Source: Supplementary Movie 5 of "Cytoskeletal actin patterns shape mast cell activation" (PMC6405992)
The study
The authors place live rat basophilic leukemia cells (RBL-2H3, a model mast cell line) on activating glass coated with TNP-BSA and IgE, which engages the FCε receptors, and film the actin cortex at the contact with the glass.

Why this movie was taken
It is part of the close description of actin organisation in untreated cells some minutes after contact. One cell is seen in the xy plane at its basal membrane by extended TIRF-SIM, which lights only about the lowest 100 nm, so actin higher in the cell is not seen. Grey is Lifeact-citrine, which labels F-actin; brighter means more labelled F-actin in this layer. The paper calls the very bright actin patches "actin patterns" and sorts them by shape into vortices and asters. The frames supplied show a single panel without clock or scale bar. The legend states 200 ms between frames and scale bars of 5 and 1 µm; whether that interval holds for this whole file is unsure.

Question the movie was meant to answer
Do the bright actin patterns and the surrounding F-actin network change in shape, position or number over time, and where in the contact?

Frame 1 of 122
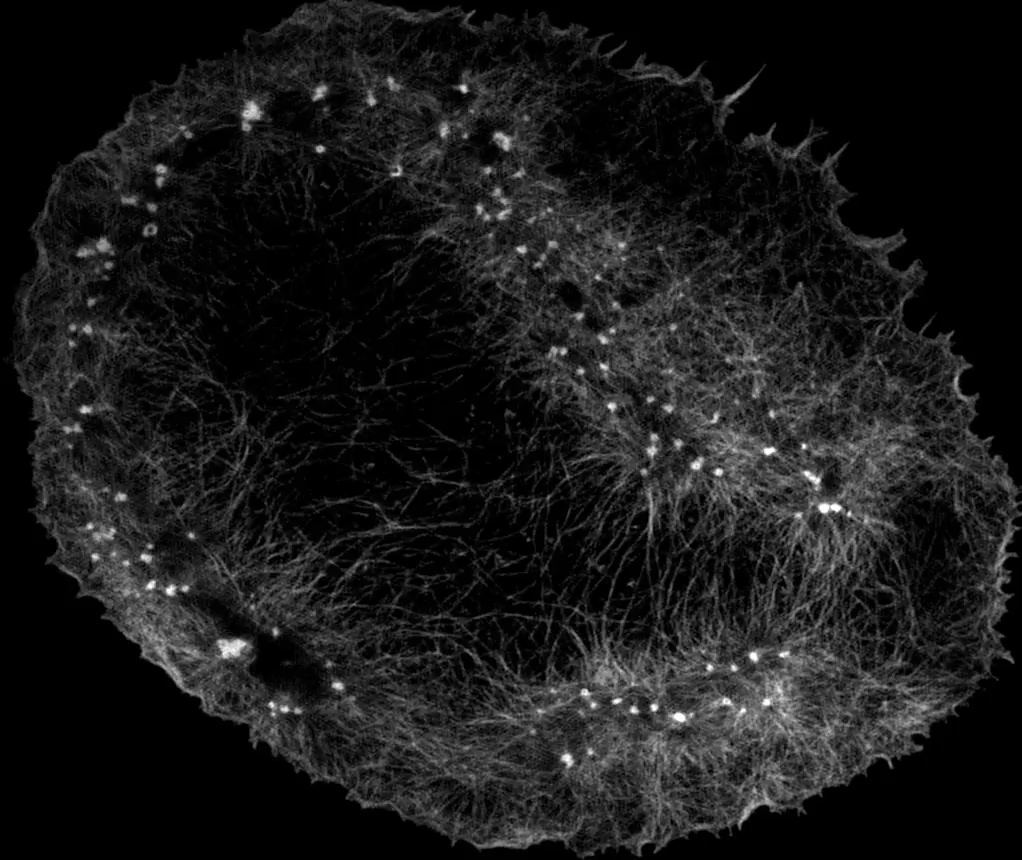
This mast cell is spread on antigen-coated glass, where TNP-BSA bound to IgE clusters its FcεRI receptors. In mast cells generally, that signal passes through Lyn and Syk kinases to Rho-family GTPases, which remodel cortical actin to drive spreading and also influence granule secretion. Lifeact reports the F-actin lying against the contact membrane, and the film asks whether its bright patterns and surrounding mesh move, reshape or turn over.

The cell is already broadly spread, with its cortex divided into zones. Short spikes and small ruffles fringe the margin, probably protrusions or retraction fibres. Inside it, a dense fine meshwork holds dozens of compact actin patches, arranged in an arc just inside the periphery and a band crossing the contact. Some patches are star-like, with filaments fanning into the mesh as expected of asters, and at least one is a small ring. Arp2/3-driven nucleation probably builds them: no nucleator is labelled here, but two-colour movies of other cells in this study show Arp2/3 on such patches.

The large central region lacks bright patches and keeps only sparse, long, individually resolved filaments or thin bundles and a few faint puncta. Its cortex has probably been thinned. Membrane lifted off the glass would also look dark, but filaments this sharp put much of it within the illuminated layer. One frame cannot show whether the patches are stable or constantly rebuilt.

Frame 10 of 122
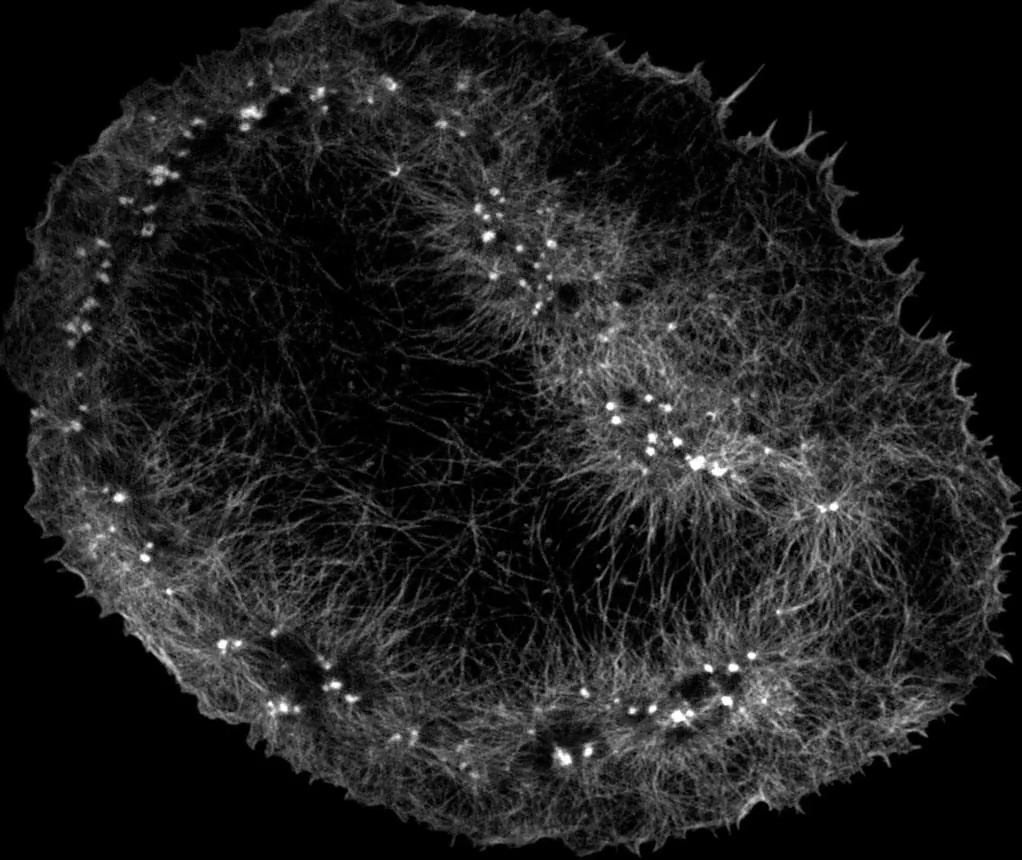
The cortex is remodelling mainly by local assembly and loss of F-actin, while many patches hold their places. In the lower arc, the mesh clears within a few frames to leave an actin-poor hole between two rows of patches, which then partly closes as filaments refill it; by frame 10 another opens around a brightening pair further along the arc. An older hole near the lower-left margin fills in, and the large patch beside it shrinks to small puncta. Such clearings could be local disassembly, contractile opening of the mesh or brief membrane lift-off; Lifeact alone cannot separate these.

In the crossing band, scattered patches fade while others brighten into two clusters, with filaments radiating into the sparse centre. Total patch number does not fall, so nucleation is probably shifting between sites rather than shutting down. Part of the left and upper-left margin creeps outward as a faint lamella, but parts of the opposite margin draw in about as much and the contact area stays within 1%, so the cell is hardly spreading further.

At 200 ms per frame this would take under 2 s. The fine mesh changes as much in one frame here as in roughly one to two seconds in this study's clocked movies of other cells, so the true interval is probably longer.

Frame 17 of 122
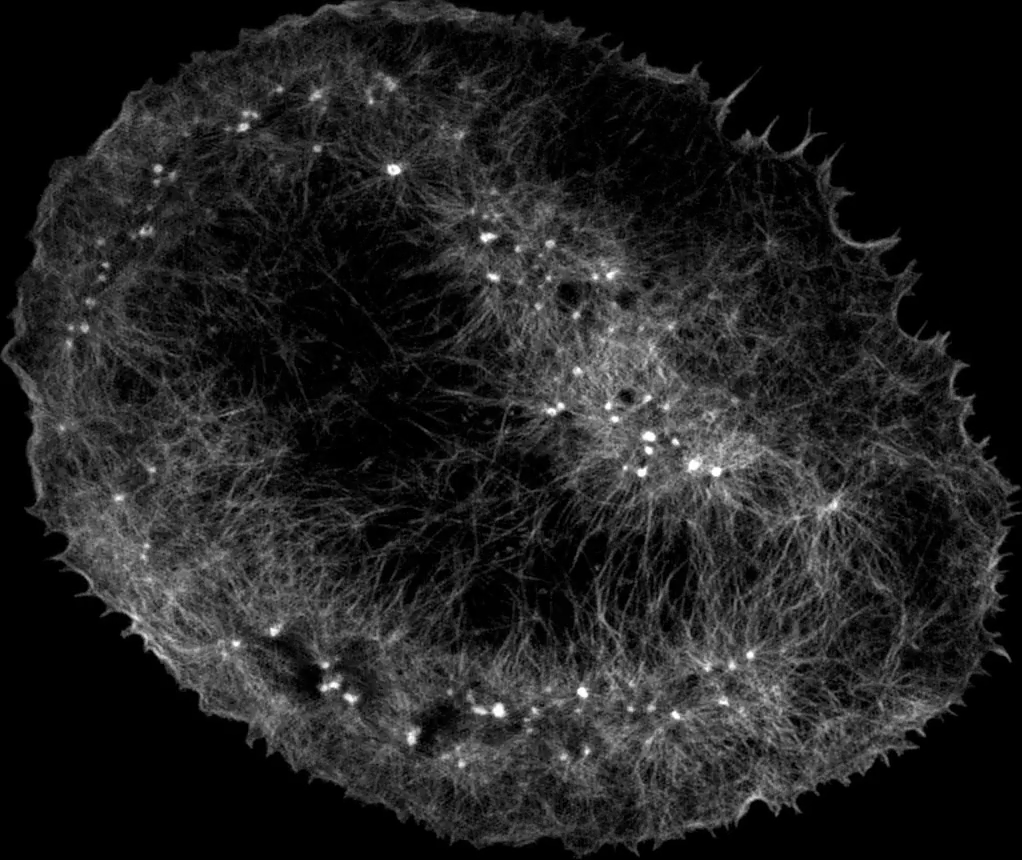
The cortex is relocating its actin assembly sites along the peripheral arc, mostly by replacing patches rather than dragging them. In the lower arc, a bright patch group loses F-actin while mesh refills the holes beside it. From about frame 13, new patches appear further along the arc and brighten, and a fresh actin-poor hole opens next to them. Loss at one site with gain nearby suggests a travelling zone of nucleation, as in the actin waves described in stimulated mast cells, but independent turnover could look similar. The patches along the left arc also dim.

Near the upper end of the crossing band, a faint curved focus becomes a compact bright ring by frame 13 and persists, perhaps a vortex forming. A new pair arises at the band's inner edge. The aster near the right end goes from two foci to one, by fusion or loss, yet keeps its radiating filaments, so aster arms can outlast changes in their core. Filaments also thicken along the lower-left rim of the sparse centre.

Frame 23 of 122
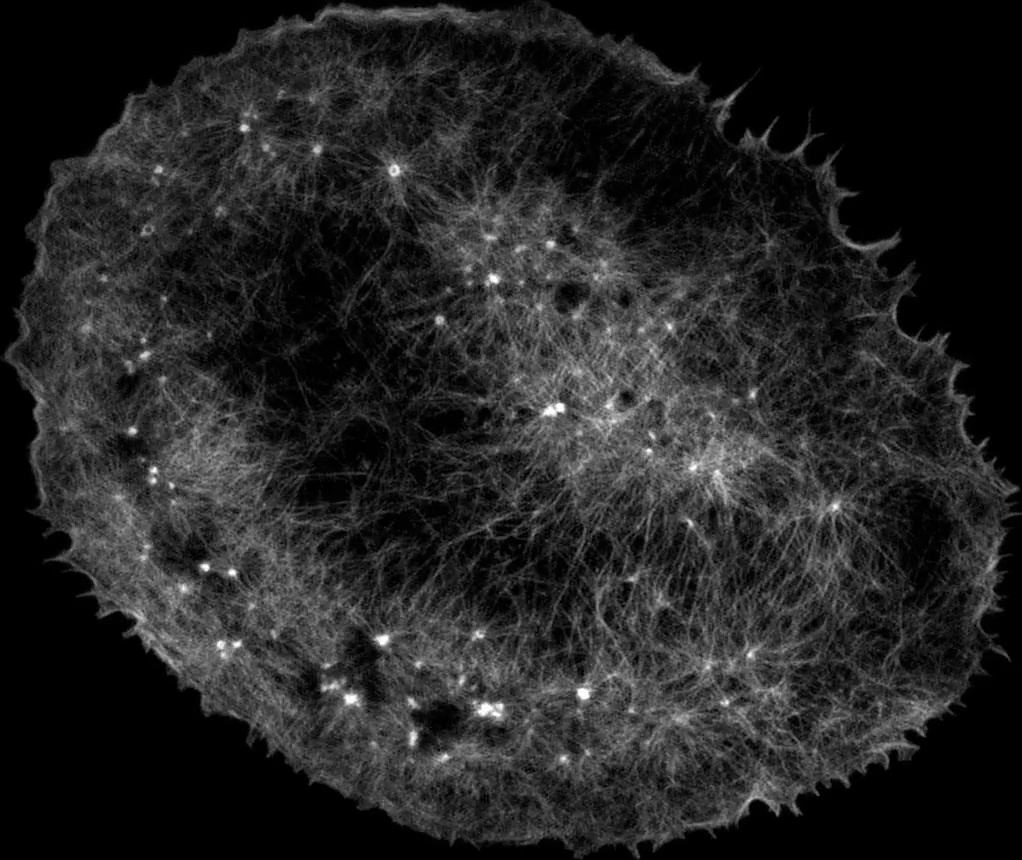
The cell is shifting patch assembly toward the left and lower-left arc while dismantling it in the crossing band. New foci appear along the lower-left arc by frame 19, then successively further up the left side, several beside small actin-poor pockets. This order supports the travelling nucleation zone suggested earlier, though independent sites switching on in turn remain possible. In the band, most patches fade between frames 20 and 23 but their mesh remains, so patch cores turn over faster than the surrounding network.

Survivors differ: the inner-edge pair grows into one bright doublet, the ring near the band's upper end keeps its place and shows a clear hollow, and a new focus arises at the edge of the sparse centre. In the lower arc, one hole refills as another opens beside a brightening patch.

The sparse centre also gains crossing filaments, especially in its lower half, probably by growth inward from the rim or membrane settling closer to the glass.

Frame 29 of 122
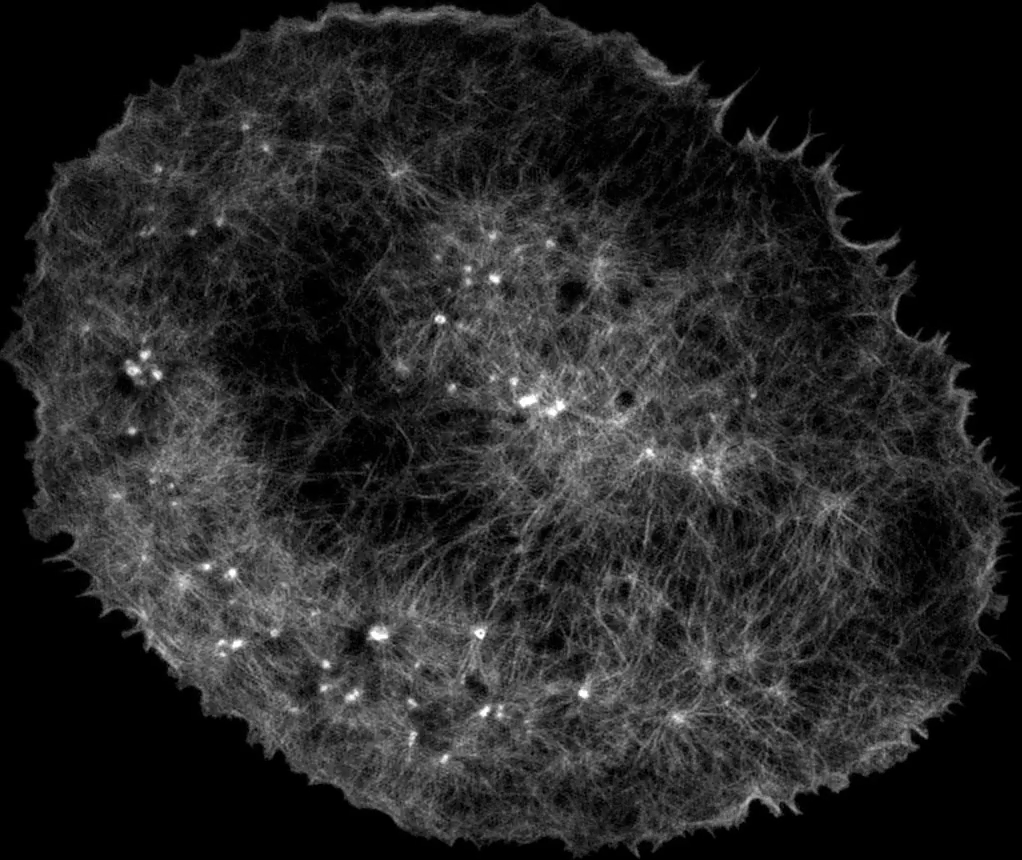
The cell converts some patches from compact rings into open asters while building new rings elsewhere. The ring near the band's upper end, which already carried radiating filaments, stays closed to frame 26, opens on one side at 27 and by 28-29 is a star without a bright core. The right-end aster also loses its bright core but keeps its arms, strengthening the view that arms outlast cores. Nucleation probably falls at the core while existing filaments persist, though filaments could also splay outward. A similar vortex-to-star change is described in HeLa cells, where vortices kept their form with myosin II inhibited (PMC5316839), so myosin may not be needed. Meanwhile, a weak focus at the lower arc's inner edge becomes a hollow ring by frame 26 and persists.

Assembly continues up the left arc, where scattered puncta become a tight rosette as the foci just below fade. In the lower arc, patches shrink and mesh refills most of the large hole. The band advances into the sparse centre: new foci brighten at its inner edge, another bright patch forms beside the doublet, and mesh spreads ahead of them. Small round gaps within the band persist, unlike the arc's transient holes, so they may have a different cause.

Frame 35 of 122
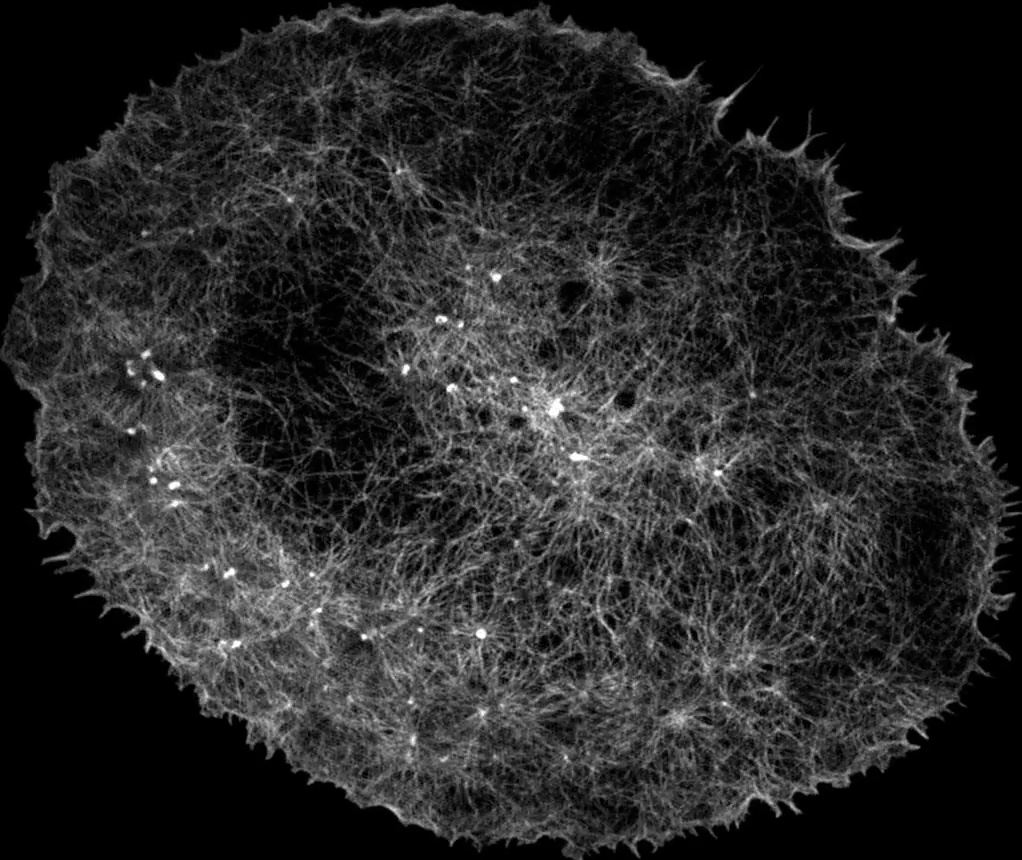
The cell is merging actin patches in the crossing band while restarting assembly on the left arc. The two bright band patches join into an irregular mass by frame 31, then condense to one focus with radiating filaments. Contractile pulling, perhaps by myosin II, could do this, as could growth between the patches followed by loss of one. A new focus arises nearby at frame 32 and lengthens, and smaller foci brighten along the band's inner edge, so assembly there continues.

On the left, the rosette loosens into foci around a hollow, and from frame 33 a second cluster assembles below it, where foci had faded. This weakens the idea of a nucleation zone travelling steadily upward; local sites may instead re-fire.

The lower arc's large patch breaks down, and other foci there fade, one leaving an aster. The inner-edge ring keeps its place but its hollow fills by frame 35, leaving a solid core with radiating filaments, so a ring can close as well as open. The abruptly crisper mesh at frame 35 is probably a focus or reconstruction change, not bundling; sharper imaging should show a hollow better, so the filling is probably real.

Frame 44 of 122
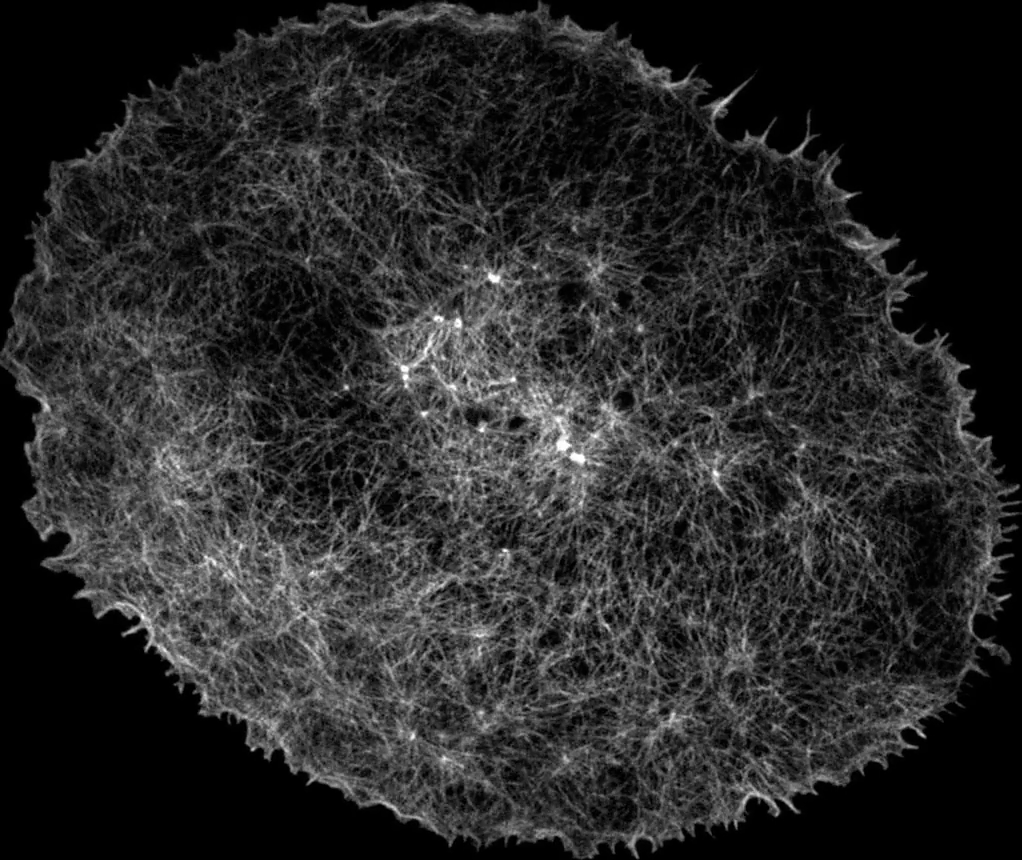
The cell is winding down patch assembly along the left and lower arc, while the crossing band stays active. The foci go in turn rather than at once: those along the lower-left arc thin out first, the left rosette and the cluster below it have lost their bright cores by about frames 42-44, and only a few puncta remain near the lower margin. Dense mesh stays and fills the hollows. This staggered but regional loss suggests a gradual fall in nucleation signalling on top of local re-firing, perhaps lower Cdc42 activity, though no signal is labelled here. The former ring at the lower arc's inner edge, now a solid core, also shrinks, stretches and dissolves, so it too was transient.

In the band, the merged focus briefly shows a hollow at frame 37, condenses, then breaks up as F-actin concentrates beside its neighbour, leaving two adjoining foci. Bundles link the inner-edge foci from about frames 38-39, probably by crosslinking or myosin pulling on filaments between them. Another focus flares beside a small round gap and fades, while the gap persists.

Fine mesh keeps invading the sparse centre, and a small focus appears within it by frame 43.

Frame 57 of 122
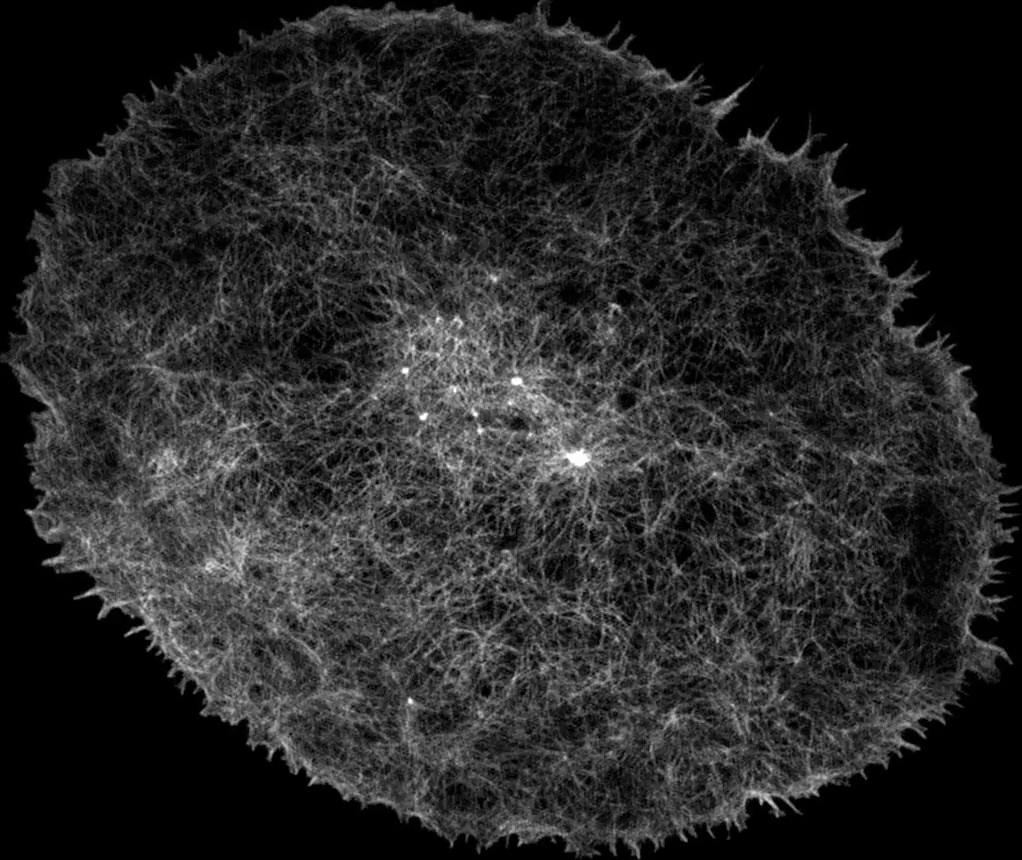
The cell is concentrating its brightest actin into one aster in the crossing band, while the peripheral arc stays quiet. The two adjoining foci join by frames 46-48, and a small hollow shows within them from about 47, making a ring that is clear at 49 and 52-53. The ring fills to a solid core with radiating filaments by 56. An earlier band ring became an aster by losing its core, whereas this one and the lower-arc ring filled in, so vortex and aster are probably interchangeable states of one structure. Contraction drawing filaments inward or renewed nucleation in the hollow could both fill it.

The bundles linking the inner-edge foci dissolve, yet those foci shrink to puncta almost without moving. They are probably anchored to the membrane, which weakens the idea that the bundles were pulling them together. Another focus brightens between them and the aster from frame 51, and puncta flare briefly toward the band's right end.

Mesh now fills much of the once-sparse centre, evening out the cortex. Some round gaps in the band also shrink, so they are longer-lived than the arc's holes but not permanent.

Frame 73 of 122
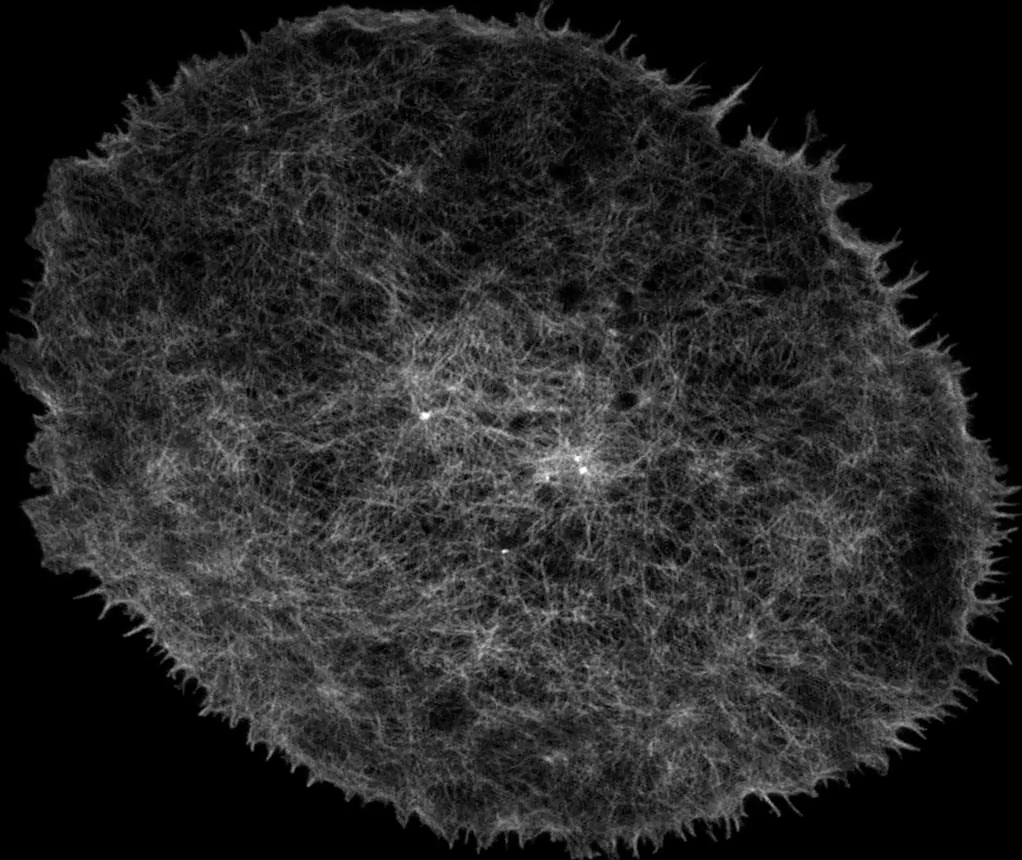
The cell is now dismantling its dominant aster, though not steadily, leaving few bright patches in a more even cortex. The solid core stretches to one side at frames 59-62 and shrinks by 63-64. It then re-brightens as two adjoining foci at 65-68, with the newer one becoming the stronger, before fading to a few small foci in a broad filament halo by 73. Core F-actin is therefore lost in bouts, with fresh assembly beside the old site, while the arms remain as in earlier asters. Nucleation probably fell and broke into local sites; sideways pulling by myosin could also stretch the core, but no motor is labelled.

Most of the band's other puncta fade by about frame 65, and one reappears briefly near 70. A single inner-edge focus stays fixed and gathers radiating filaments, so neighbouring sites are not controlled in unison. In the lower half, a star of filaments persists with no bright core, suggesting that crosslinking can maintain an aster without strong assembly.

The round gaps beside the band largely persist. The lower-left margin spreads into a small flat lamella, but other stretches draw in and the contact does not grow, so the edge is being redistributed rather than extended.

